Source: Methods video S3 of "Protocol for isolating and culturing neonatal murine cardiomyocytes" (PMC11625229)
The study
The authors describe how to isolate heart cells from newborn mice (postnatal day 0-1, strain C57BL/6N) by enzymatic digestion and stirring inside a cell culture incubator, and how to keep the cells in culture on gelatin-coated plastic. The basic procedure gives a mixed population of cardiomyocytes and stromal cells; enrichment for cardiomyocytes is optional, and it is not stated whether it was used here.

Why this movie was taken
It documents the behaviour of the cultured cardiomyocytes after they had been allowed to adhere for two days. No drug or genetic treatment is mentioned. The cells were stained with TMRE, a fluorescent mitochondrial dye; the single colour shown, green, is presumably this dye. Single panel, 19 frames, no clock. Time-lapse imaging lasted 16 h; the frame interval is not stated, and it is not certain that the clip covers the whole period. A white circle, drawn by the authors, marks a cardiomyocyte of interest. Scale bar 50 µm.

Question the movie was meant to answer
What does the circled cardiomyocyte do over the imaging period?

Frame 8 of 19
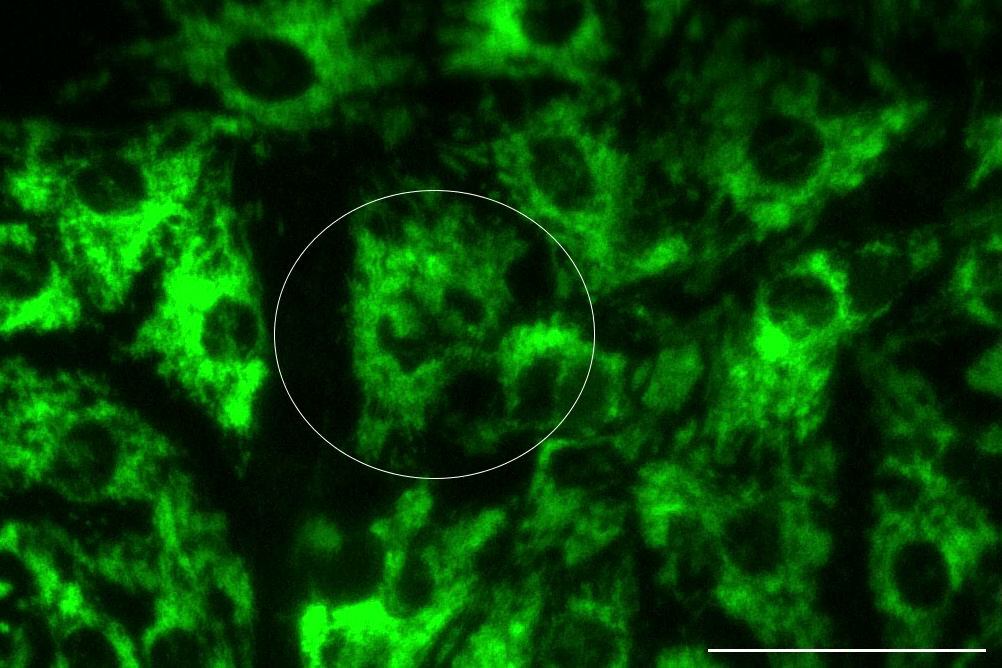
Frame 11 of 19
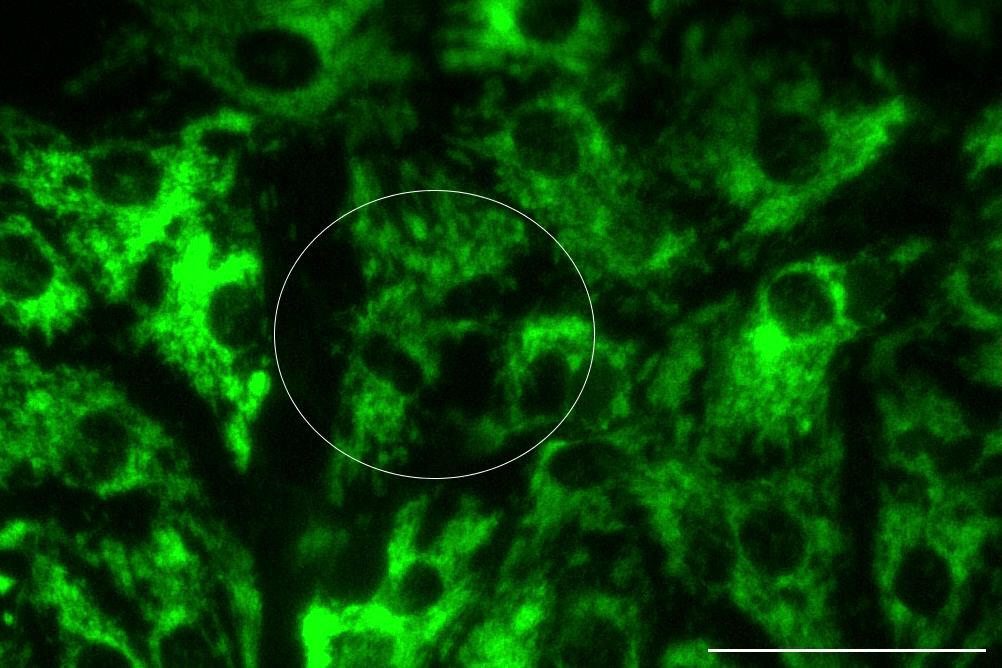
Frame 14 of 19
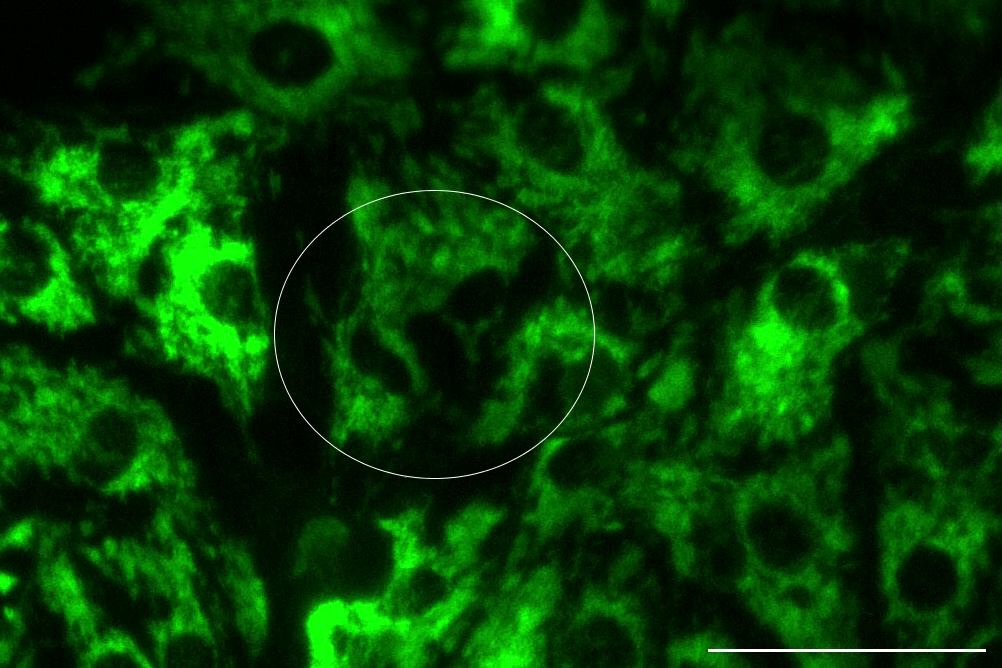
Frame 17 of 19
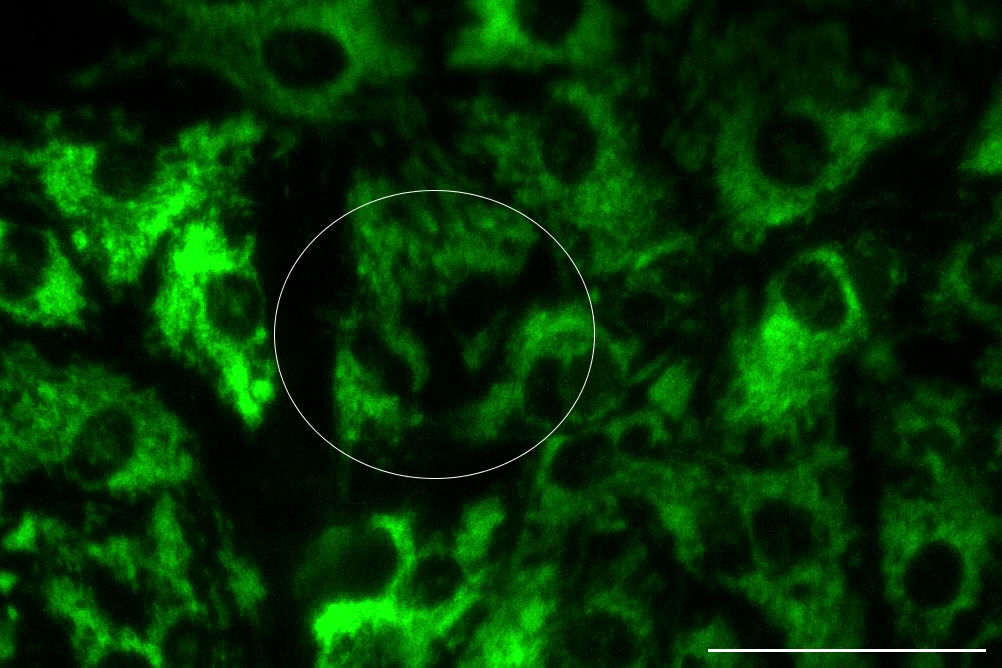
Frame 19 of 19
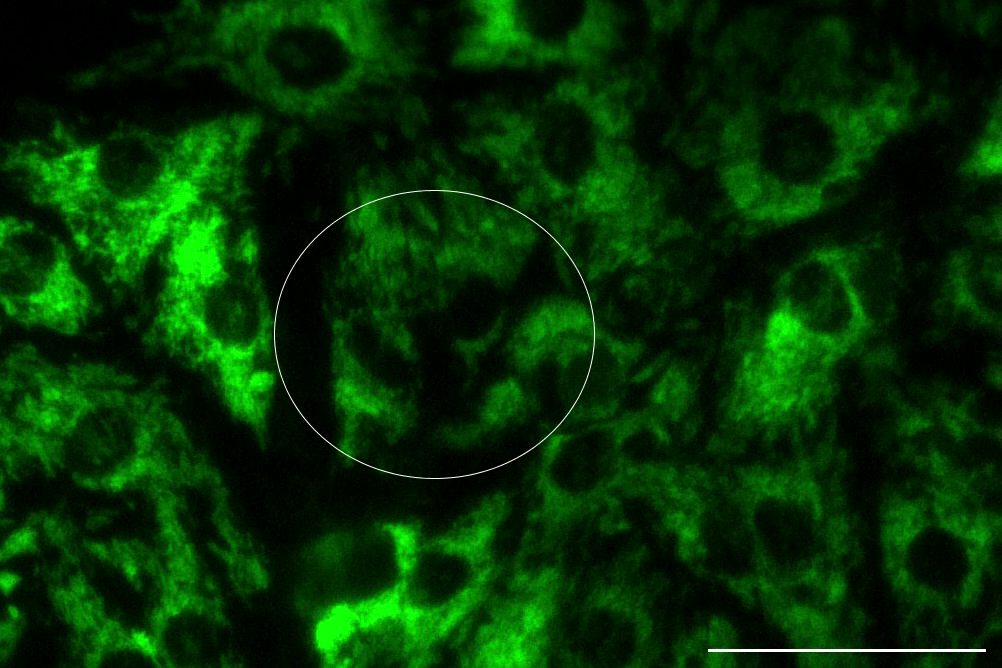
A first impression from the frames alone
A one-sided mitochondria-free cleft opens after nuclear separation, then stalls without closing or cutting through. Seen: a dark cleft enters from the bright neighbour's side over frames 8-14 and stops by about frame 15. A mitochondrial strip on the opposite side narrows but never visibly parts, and the cleft is still open in frame 19. Established: a furrow that fails normally regresses, and binucleating cardiomyocytes can furrow before failing. Inference: a state that neither completes nor regresses over several frames could be a stalled furrow, finished division with overlapping daughters, or organelle clearance. TMRE does not show membrane, so the fate is open.

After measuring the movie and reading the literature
Dividing heart cell pinches mostly from one side
In one newborn-mouse heart cell filmed in culture, a dark cleft pushes in mainly from one side after the nucleus divides and has not visibly crossed the cell when the movie ends, but the mitochondrial dye cannot show whether division stalled or was already complete.

One cell in one movie was followed, and the stain shows mitochondria only. Whether a membrane furrow formed, stalled or closed could not be tested, and the paper's other movies cannot help.

What is seen is clear enough. The circled cell loses its single nuclear void in frames 6-7 and shows two from frame 8, without obvious rounding. The dark cleft is real. It does not open from nothing: in frames 5-7 a notch at the lower right is already joined to the cell-free gap. It then pushes about 15 µm between the young nuclei by frame 15 and holds there to frame 19. Frames 8-14 share one display setting and little drift.

Two details of the first reading change. The cut is lopsided rather than one-sided, since a 3-4 µm notch faces it in frames 11-12 and 17-19. And the mitochondrial bridge goes on narrowing from frame 15 to 17 at all three thresholds, then is somewhat wider in frames 18-19. That rebound goes against steady cutting and would suit a stall or early regression, but focus could also cause it. The display jumps between frames 15 and 16, just where the stop was placed.

The bridge never visibly parts, in 12 of 12 frames. This says less than it seems. By the same measure two plainly different cells are also joined, and in frames 18-19 the bridge is no stronger than that (0.41 and 0.47 against 0.44 and 0.43). Yet a search for a seam across the bridge found none, although it picked out a known cell border in 6 of 7 frames. The two controls point in opposite directions, so the outcome stays open.

I favour ordinary cytokinesis with an uneven furrow in a flat cell against a neighbour, about 70%, from its link to the outside gap, its position between the nuclei and the opposing notch. Darkness does not settle it, because the upper nucleus becomes as dark, so mitochondria-free cytoplasm remains possible. Touching daughters and unfinished division are about equally likely.

The paper calls this a cell undergoing division and, in the passages read, says nothing of the furrow or its completion; none of its four figures shows it. The nearest paper opened filmed both complete division and binucleation in neonatal mouse cardiomyocytes. What remains new is the lopsided, lingering cleft in one cell. The useful caution is that this clip, offered as evidence of proliferation, does not itself show a finished division.

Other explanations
1. Incomplete division (stall, or regression to a binucleate cell), part of the 35%. For: no seam found; bridge slightly wider again in f18-19; failed division is well known and stiff substrates favour binucleation. Against: cleft tip retreats by at most about 1 µm in f15-19; bridge level has dropped to that between different cells.
2. Mitochondria cleared from intact cytoplasm, or edge retraction without a contractile furrow, about 25%. For: upper nucleus equally dark, wide mitochondrial rearrangement. Against: continuity with the outside gap, opposed notch.
3. Focus, drift or display artefact, about 5% for the cleft. For: display jump at f15/16. Against: cleft grows over f8-14 in one display setting with small drift. The apparent stop and the f18 rebound are less secure; focus alone could change bridge width.

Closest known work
Nearest, PMC4558647 (opened, passages read): P1 mouse cardiomyocytes filmed live show karyokinesis then binucleation in spread cells without shape change, or rounding then complete cytokinesis within about 2 h; rigid matrix favours binucleation. Same: neonatal mouse cells, live. Differs: lineage reporter used; the passages read do not describe a lopsided, persisting partial furrow. That shape in one cell is all that is left as new.
PMC5567176 (opened, passages read): rat cardiomyocytes reach midbody stage and fail abscission with mislocalised anillin; rings form in dividing and binucleating cells. Fixed sections.
PMC8880351 (opened, passages read): human iPSC cardiomyocytes, live, dividing or binucleating; no lopsided furrow in passages read.
PMC4467976 (opened, passages read): rat myocyte mitosis; binucleation and division not separated.
Search abstracts only: PMC12013513, unilateral furrowing in the C. elegans zygote; PMC11090133, late cytokinetic regression in human hepatocytes; PMC4812650, mitochondria carried to the furrow in HeLa, whereas this cleft is empty of them.

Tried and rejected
Joined signal as proof of one cytoplasm: rejected, different cells score the same by f18-19. Seam as proof of separation: not found, though a known border was found in 6 of 7 frames at rank 0.05 or less; the a check version had a poor control. In a check the seam box gave rank 0 in f1, before division, because drift put other structure there, so only f11-19 are used; its printed border ranks for f8-19 are empty values and are ignored. Darkness as proof of outside space: failed. Automatic widths of checks were unstable and are replaced by; a check widths (about 13 µm f12, 9 f15, 6 f17 and f19) hid the f18 rebound. Minutes per stage not given: frame interval unknown. No cardiac marker in the movie; 'cardiomyocyte' is the authors' label.

